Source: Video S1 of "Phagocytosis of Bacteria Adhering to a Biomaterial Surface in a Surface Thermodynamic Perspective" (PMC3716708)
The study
The authors let staphylococci adhere to and grow on glass in a parallel plate flow chamber at 37°C, add phagocytic cells, and measure phagocytosis, comparing six bacterial strains and three phagocyte lines.

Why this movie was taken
It illustrates the "indirect" method, in which bacteria on the glass are counted in phase-contrast images. The bacteria are S. aureus ATCC 12600 carrying a GFP plasmid; the phagocytes are J774A.1 murine macrophages in medium with 10% serum. The indirect method uses phase contrast (40× objective, CCD camera), so GFP is not the readout and no stain is described. In the protocol, flow is stopped for 2 h after the phagocytes enter, so they can settle. The bacterial growth time before that (1 or 3.5 h for this strain), frame interval, playback speed and scale are not stated for this movie. The file opens with a title card and ends with a text card naming the department.

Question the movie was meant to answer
How do the macrophages and the bacteria on the glass behave over time when they are together, and does the number of bacteria on the surface change?

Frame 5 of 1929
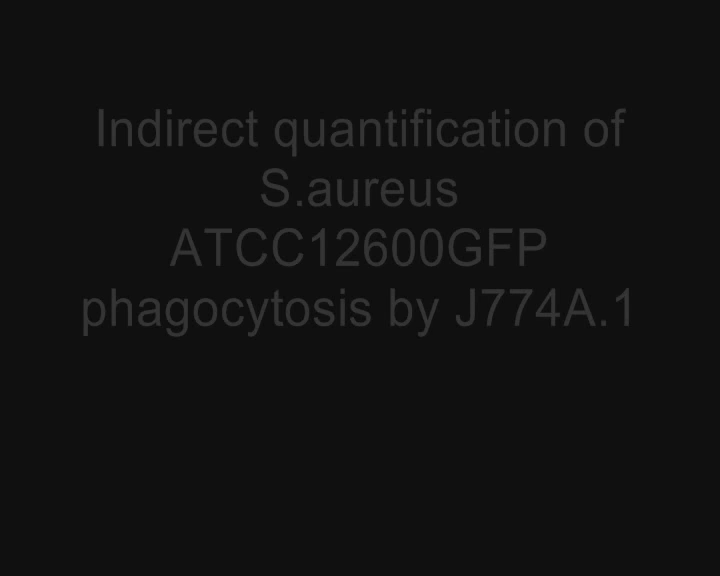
Two cell types will meet on glass here: *S. aureus* ATCC 12600, a non-motile coccus about a micrometre across that divides into clusters, and J774A.1 mouse macrophages, more than ten times wider. From other work, a macrophage finds bacteria by extending actin-driven ruffles and protrusions, binds them through scavenger, complement or Fc receptors, and closes its membrane around them to form a phagosome that then fuses with lysosomes. The 10% serum may supply opsonins, though how active these are is not stated. A bacterium stuck to a surface is a harder target than a floating one, because the macrophage must break its bond to the glass, and perhaps to its neighbours, before engulfing it.

The experiment sets that removal against bacterial growth, since at 37°C the staphylococci can keep dividing. Counting bacteria left on the glass is indirect: a fall could mean uptake, detachment or concealment beneath a spread macrophage, and continued division could mask uptake.

No cells are visible yet; the frame is a title card naming the strain, the macrophage line and the indirect method. The starting bacterial density, and whether the macrophages have settled or spread, therefore remain unknown.

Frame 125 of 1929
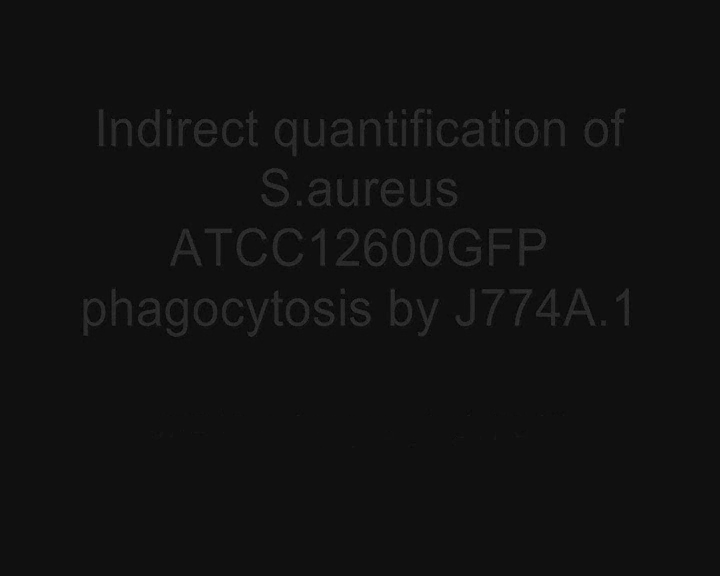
No macrophage or bacterium has come into view yet: the title card only brightened, added the author credit and faded, so this interval says nothing about uptake, growth or detachment, and no biological time can be read from it.

When the cells appear, the first images will set the baseline. Staphylococci lying singly or in pairs would suggest a short growth period on the glass, while packed clusters would suggest several rounds of division and a target held together by neighbours as well as by the surface. Macrophages that are still round, and bright-edged in phase contrast, have probably only just settled; flattened ones with thin margins have already built adhesions and an actin-driven leading edge, and so can begin to search. If clearing has already begun by then, the first count will underestimate the bacteria originally present.

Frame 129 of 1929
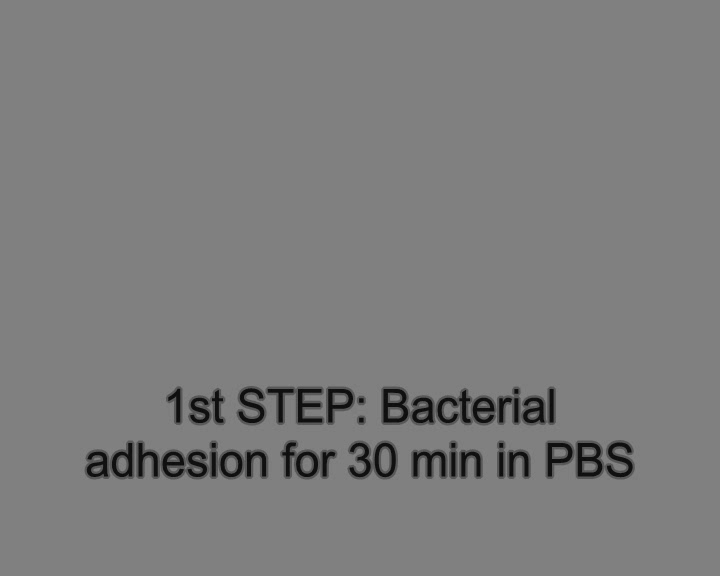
The staphylococci are introduced first, on their own: the new caption says they adhere for 30 min in PBS. The field behind it is uniform, with no bacterium or macrophage, so it is either bare glass before any cells arrive or just a blank card.

PBS carries no nutrients, so any rise in bacterial number during this step should come mostly from new arrivals, apart from cells finishing divisions already under way. *S. aureus* cannot swim, so flow, sedimentation and diffusion must bring it to the wall. Both glass and the staphylococcal wall are usually negatively charged; the salt in PBS screens much of that repulsion, probably letting van der Waals attraction and wall polymers such as teichoic acids hold the cells. That bond is what a macrophage must later break.

This corrects my earlier expectation that the first cells seen would be bacteria and macrophages already together: the movie appears to start with colonisation, so the starting bacterial density may be visible after all.

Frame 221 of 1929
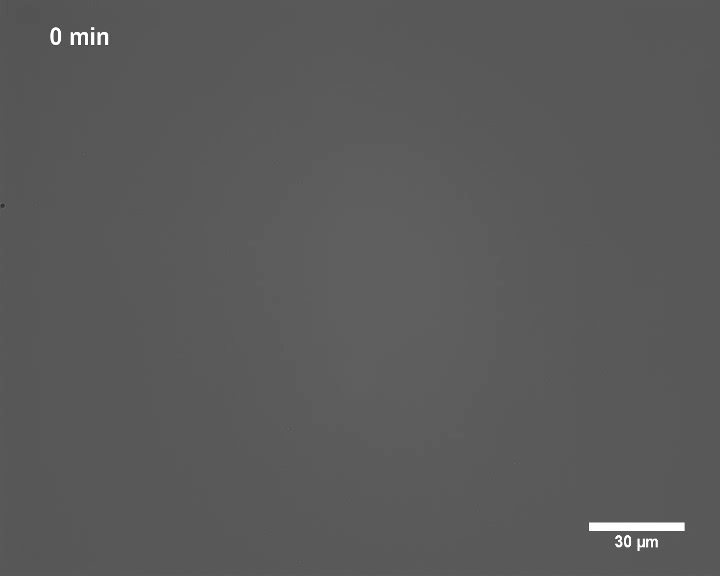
The glass is essentially uncolonised when the adhesion clock reads 0 min, so nearly every staphylococcus that later appears here must arrive from suspension or descend from one that did. One dark speck at the field's edge is about the size of a coccus, but it could equally be debris; it will be informative only if it stays put or divides. No macrophage is present, as expected for this step.

The first cocci will meet a surface with almost no neighbours to block them. Their early accumulation should therefore reflect how fast flow, settling and diffusion deliver them and what fraction stick on contact.

The scale bar puts the field at roughly 230 by 180 µm, large enough for many separate bacteria and several macrophages, though only a small sample of the chamber. The starting density is now known to be near zero, and the on-screen clock gives biological time for this step.

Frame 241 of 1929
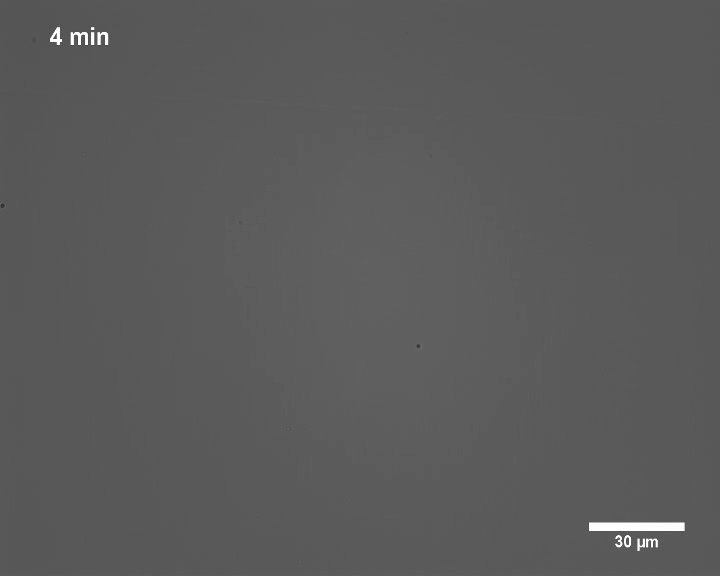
Staphylococci have begun to colonise the glass, but slowly. One particle about a micrometre across, the size of a single coccus, appears near the middle of the bare field by 1 min and holds its position through 4 min, as expected of a bacterium that has bonded to the surface. Staying put for three minutes argues against a cell merely drifting past. In other work, initially weak bonds often strengthen over the first minutes as water is squeezed out and wall polymers make contact; that is probably happening here but cannot be seen.

A few fainter specks are present by 4 min; they may be cocci just above the focal plane, but are too weak to count. One clear arrival in this small area suggests that supply is still limiting: bacteria may only now be reaching the near-wall fluid. The edge speck has also stayed put, so it is attached, though debris would do the same.

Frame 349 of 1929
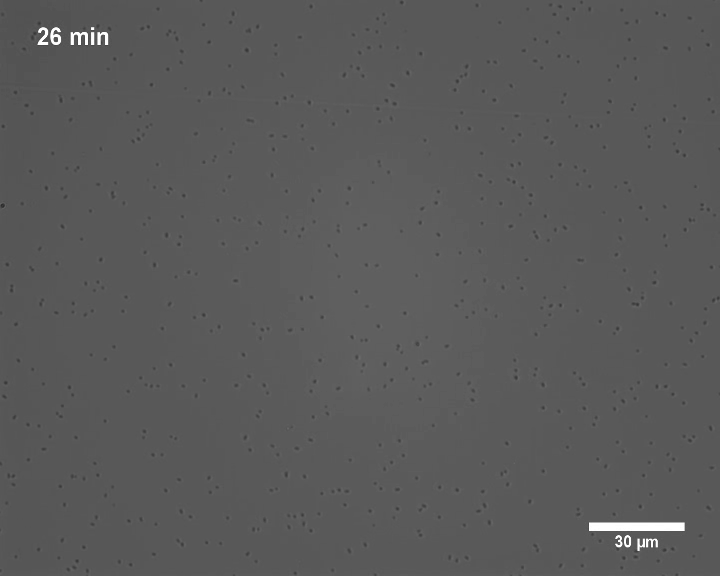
Staphylococci are now colonising the glass steadily, mainly by deposition from suspension. A single clear coccus in the central area at 4 min becomes about 15 by 7 min and roughly 100 by 26 min, with several hundred across the field. The sudden start after a quiet few minutes supports the earlier idea that bacteria had not yet reached the wall. Arrival then continues without an obvious plateau, as expected when the cocci cover only about 1% of the glass and rarely block one another.

Most cocci I can follow, including the first, stay in place to 26 min, so adhesion is largely irreversible on this timescale. One faint speck at 4 min became a clear, stationary coccus, so it was probably a real arrival.

Cells lie scattered, singly or in apparent pairs. Pairs may have landed joined after an earlier division or settled side by side; new cells mostly appear at empty sites, which argues against growth as the main source. Macrophages will therefore have a countable, mostly unclustered starting population, unless growth follows first.

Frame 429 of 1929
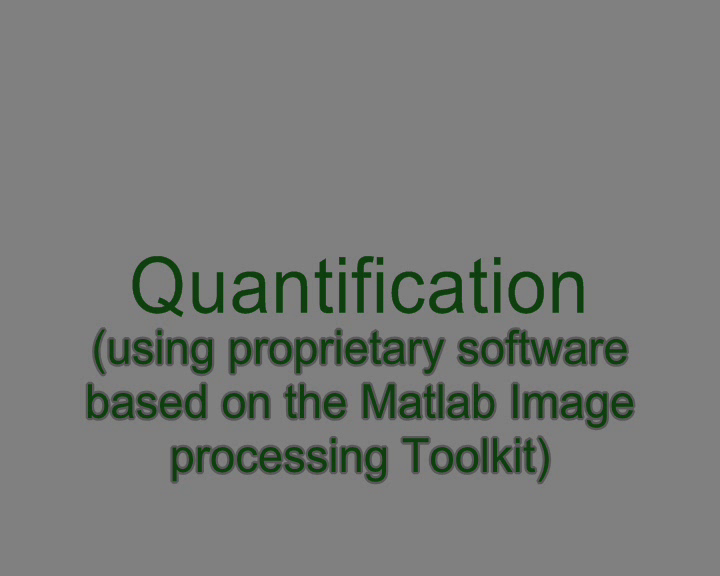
The staphylococci are out of view, so this interval shows nothing new about adhesion. The last bacteria seen were still scattered at 26 min, and whether accumulation continued to the stated 30 min is unknown. A caption now announces software quantification, presumably of the bacteria that have just adhered.

At this stage a count should follow the biology closely, because most cocci sit apart on bare glass and each makes its own dark spot in phase contrast. Touching pairs are the main ambiguity: two daughters that have not separated, or two neighbours that landed together, could register as one object. That error should grow if the staphylococci later divide into clusters, and a spread macrophage could hide bacteria beneath it. The count also cannot tell living from dead cells. This adhesion-stage number is therefore probably the most reliable baseline, but growth before macrophages arrive would replace it with a higher one.

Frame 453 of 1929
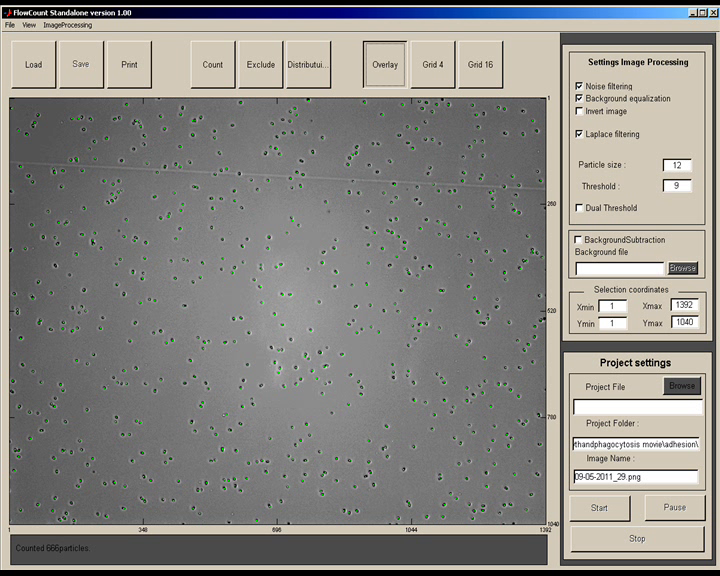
The staphylococci have built a sparse layer of mostly separate cells, and the software counts 666 particles. If this is the same roughly 230 by 180 µm field, that is about 1.6 million bacteria per cm², still only about 1% of the glass, consistent with the earlier estimate. The image number, 29, probably means 29 min; arrival since about 4 min would then average roughly 27 cocci per minute across the field.

The cocci are scattered widely, without obvious crowding along the scratch-like line, so deposition was probably governed mainly by random delivery to similar sites. The markers separate many close neighbours, but a few faint or edge cocci appear unmarked, so the count may be slightly low.

At this density, a newly settled macrophage about 15 µm wide would cover three or so bacteria on average. Contact could begin with little searching, and bacteria hidden beneath it could look like uptake. No macrophage is present yet.

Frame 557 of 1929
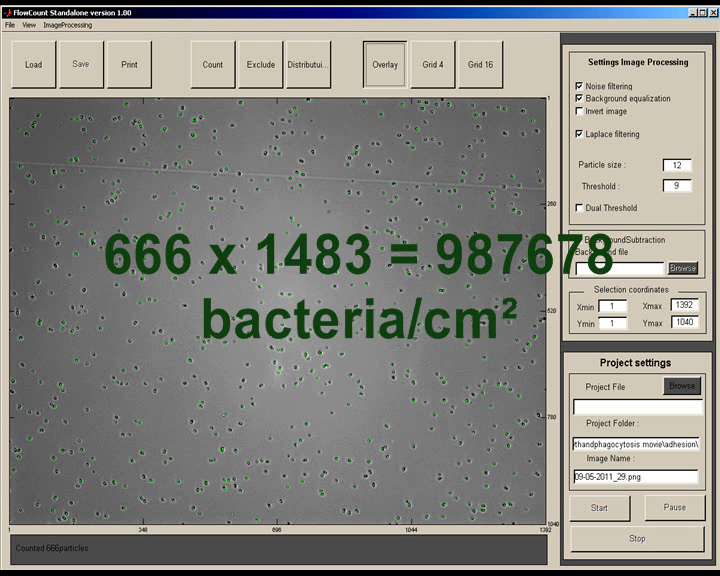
The staphylococcal layer itself does not change, because this is the same still image with the count converted to density: 666 × 1483, or about 0.99 million bacteria per cm². The interval therefore says nothing new about attachment, detachment or division.

The authors' factor implies a field of about 300 by 225 µm, whereas the scale bar gave roughly 230 by 180 µm and 1.6 million per cm². The counted image shows the same cocci over the same whole field as the time-lapse, so cropping does not explain the gap: either the bar or the factor must be wrong, and the movie does not say which. At the authors' density, each coccus has about 100 µm² of glass. If they are scattered at random, the nearest neighbour lies about 5 µm away on average, and a newly settled macrophage 15 µm wide would cover about two bacteria rather than three.

Most targets would still be held mainly by the glass rather than by one another. Growth could change that, and ratios between stages are safer than absolute densities.

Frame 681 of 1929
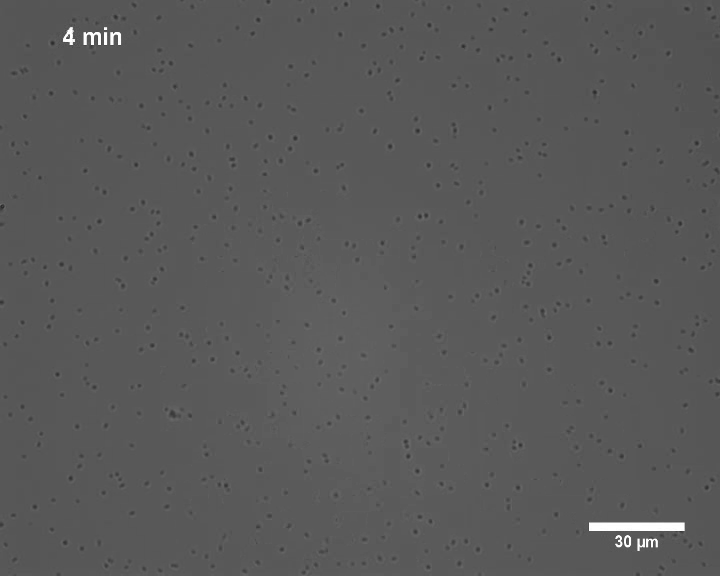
The staphylococci now move from attachment to growth: the caption gives 3.5 h in TSB, a rich broth, so adhered cells that only had salt solution can resume feeding and dividing. At 4 min on the growth clock they still lie scattered, mostly single or in close pairs, with no obvious microcolonies. That is expected, since *S. aureus* usually needs about 25 to 40 min per division in rich medium, and cells leaving PBS probably first rebuild ribosomes and metabolism. The close pairs therefore do not show that growth has begun.

About 600 cocci are present, close to the number at the end of adhesion, but their arrangement does not match the earlier field at any position. This is another patch of glass or another run, so the similar number cannot show that the layer survived the change of fluid; it shows only that growth starts from about the same density.

This settles the growth time and corrects my expectation of a mostly unclustered target: 3.5 h allows several doublings, so macrophages will probably meet clusters. No macrophage is present yet.

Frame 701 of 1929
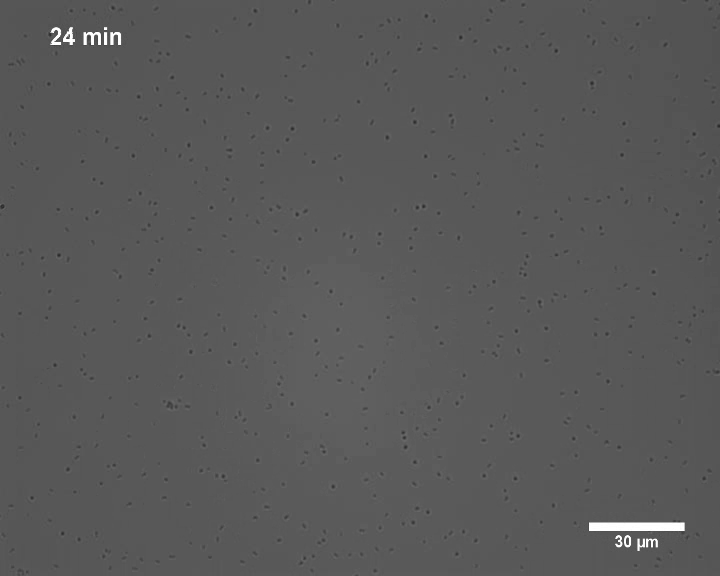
The staphylococci hold their places in TSB but have not clearly multiplied, as expected of cells still in lag after leaving PBS. The same constellation persists from 4 to 24 min, including a tight row of three and a small clump, apart from a slight shift of the whole field. Most of the layer has therefore stayed bonded to the glass in its new medium, and few cells have settled in the gaps. The apparent thinning around 8 to 16 min is a loss of focus, since the cocci return at the same sites; it is not detachment.

By 24 min many cells look slightly oblong, each pointing its own way, which argues against simple drift blur. They may be cocci lengthening and building a septum, or unseparated daughter pairs made visible by a different focus. If division is beginning, these sites should become clear doublets and then small clusters, whereas fresh deposition would fill empty glass.

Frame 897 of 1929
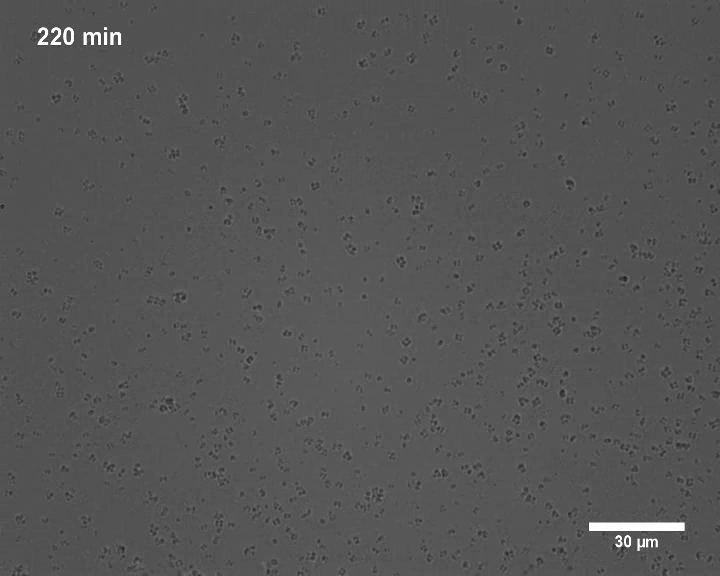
The staphylococci gain very little for about two hours, then fill the glass mainly by new arrivals rather than by founders multiplying in place. The number of separate spots stays near 600 until about 120 min. Doublets become common between 124 and 156 min and compact groups by 188 min, so some founders do divide where they stand. Since so little followed for so long, the oblong cells at 24 min were probably not early divisions, as I suggested.

From 192 to 208 min the spots jump from about 800 to 1,400, a 1.75-fold rise in 16 min that is too fast for division. Many of the additions are ready-made pairs, trios and quartets on glass that was bare four minutes earlier, with a bias toward the already denser side. By 220 min only about 40% of the founder sites hold two or more cells, and about a third still hold one. Daughters shed elsewhere in the chamber have probably settled here. A 45 min or any other generation time cannot be read from these numbers.

In other work, each *S. aureus* division plane is perpendicular to the last [PMC7427965] and daughters stay joined until autolysins part them [PMC7679415], which fits these compact groups. Macrophages, still absent, will meet bacteria bound to neighbours as well as glass, and object counts may now underestimate cells.

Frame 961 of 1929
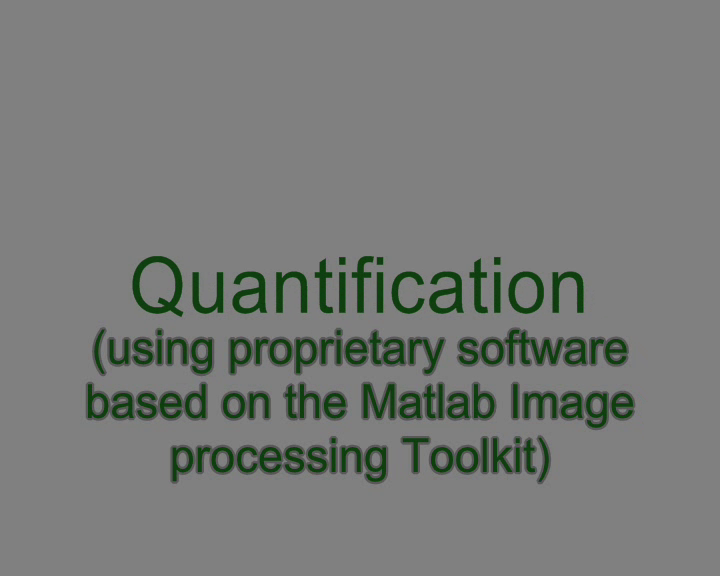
The staphylococci are out of view behind a second quantification caption, so this interval shows no growth, loss or uptake. They were last seen at 220 min as many small groups among remaining single cells, slightly past the stated 3.5 h.

The coming count should show how many cocci those groups hold. Separate spots rose about 2.5-fold, from roughly 600 to 1,500, and many spots are touching cells, so if the software separates them the earlier 666 should be exceeded by more than that. A smaller rise would suggest that joined sisters are counted as one object. Either way the count cannot tell daughters born in the field from groups that settled there.

The difference matters for phagocytosis: a macrophage taking one coccus from a merged cluster might leave the count unchanged, whereas swallowing the whole cluster would remove one object but several bacteria. No macrophage has appeared yet.

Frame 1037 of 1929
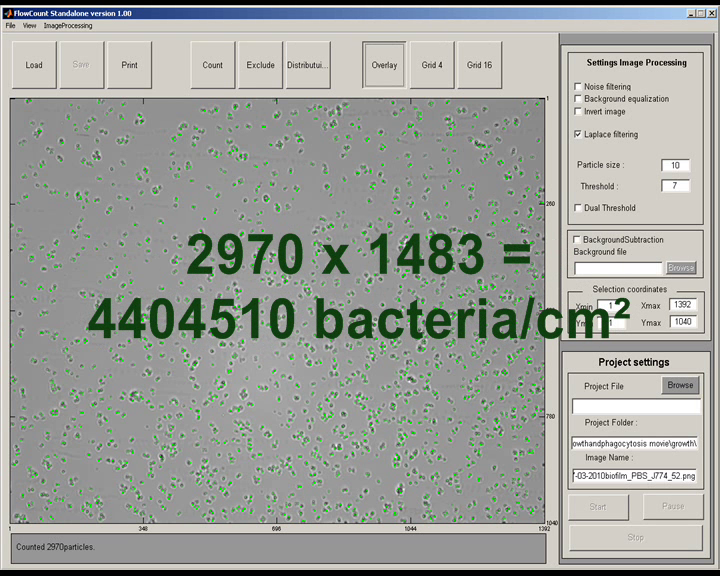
The staphylococci on the glass after growth number 2,970 by the software, about 4.4 million per cm² and 4.5 times the 666 counted after adhesion. The two counts are not one population followed in time: the image names carry different dates, in March 2010 and in 2011, and noise filtering and background equalisation are switched off here while the threshold is lower. Because growth began from about the same density as adhesion ended with, a several-fold rise is still credible, but 4.5 is not an exact multiplication factor.

Nor does it give 2.2 doublings on the surface, since much of the late increase came from groups settling onto bare glass. Several markers sit within many clusters, so the software separates at least some touching sisters, though a few may be merged or counted twice.

The picture is a still, so no growth occurs within the interval. At this density a 15 µm macrophage would cover about eight bacteria on average, up from two, but unevenly because they are clustered. More targets lie within reach, yet hiding beneath a macrophage could now remove more from the count. No macrophage is visible yet.

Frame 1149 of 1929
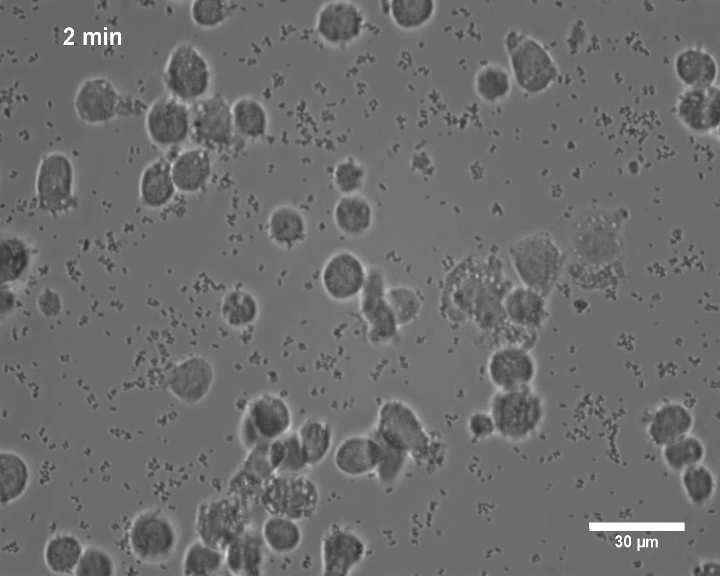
The macrophages have arrived on a lawn of clustered staphylococci and are already touching their targets, starting the contest between uptake and growth. At 0 min the glass holds bacteria alone, with about as many separate spots as at the end of growth but in a different field. One minute later about 50 macrophages, mostly 12 to 15 µm wide, stand among the same clusters. On glass that stays open, about nine in ten cocci are unchanged at 2 min once a stage shift of some 13 µm is allowed for, so nothing there has yet been cleared, and a true starting field now exists for this stage.

Most macrophages are still round, but several are pale, flattened and granular, with cocci along their margins. Those cocci may be bound, partly engulfed, or simply above or below the cell. Landing itself falls between two images. Spreading usually takes longer than a minute, so some settling time was probably left out, though less than a bacterial division, since the clusters have not grown; alternatively, some flat, pale cells may be damaged.

The caption specifies fetal bovine serum, usually poor in antibody, so direct recognition may matter more than Fc receptors; in human macrophages uptake of live unopsonised *S. aureus* did not need scavenger receptors [PMC2703801]. The high-glucose medium could also feed the bacteria. Macrophages cover roughly a fifth of the glass, so hiding alone could lower the count before any uptake.

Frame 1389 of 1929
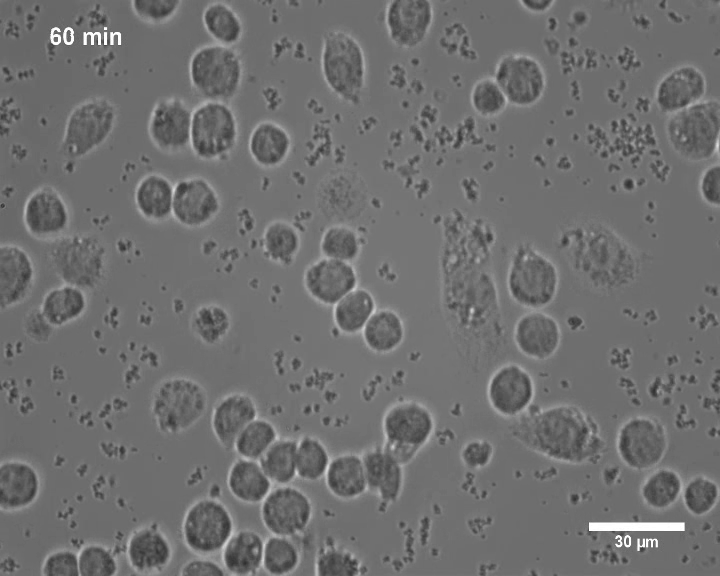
A minority of macrophages are now clearing the glass locally, while most stay round and move little. One left-of-centre cell elongates through a patch of about thirty cocci, most of which are gone by 25 min, then rounds up. A flattened cell at the upper right stretches to a neighbouring group between about 18 and 31 min and pulls back by 44 min; the glass where that group sat is bare and coccus-sized bodies now fill the cell. Exposed glass rules out hiding there, so uptake is likely, although the cocci could have been dragged along. Another round macrophage sits beside a dense patch until about 48 min, stretches onto it by 52 min and covers it by 60 min; some of those bacteria may only be concealed. In J774.1 cells lifting *E. coli* from glass, a lamellipodium pushed under each bacterium breaks its bonds one after another [PMC3791455]; similar protrusion and contraction could act here.

The large central flat cell keeps reshaping, so my suggestion that flat cells might be damaged does not fit it. One small macrophage turns pale by 12 min and widens from about 9 to 15 µm, which is probably spreading, though a swollen dead cell could look similar. The left-of-centre cell becomes lobed and still by about 57 min.

Untouched clusters persist and some look fuller. Growth probably continues, though focus also makes cocci darker and larger, so the net change in number is unclear.

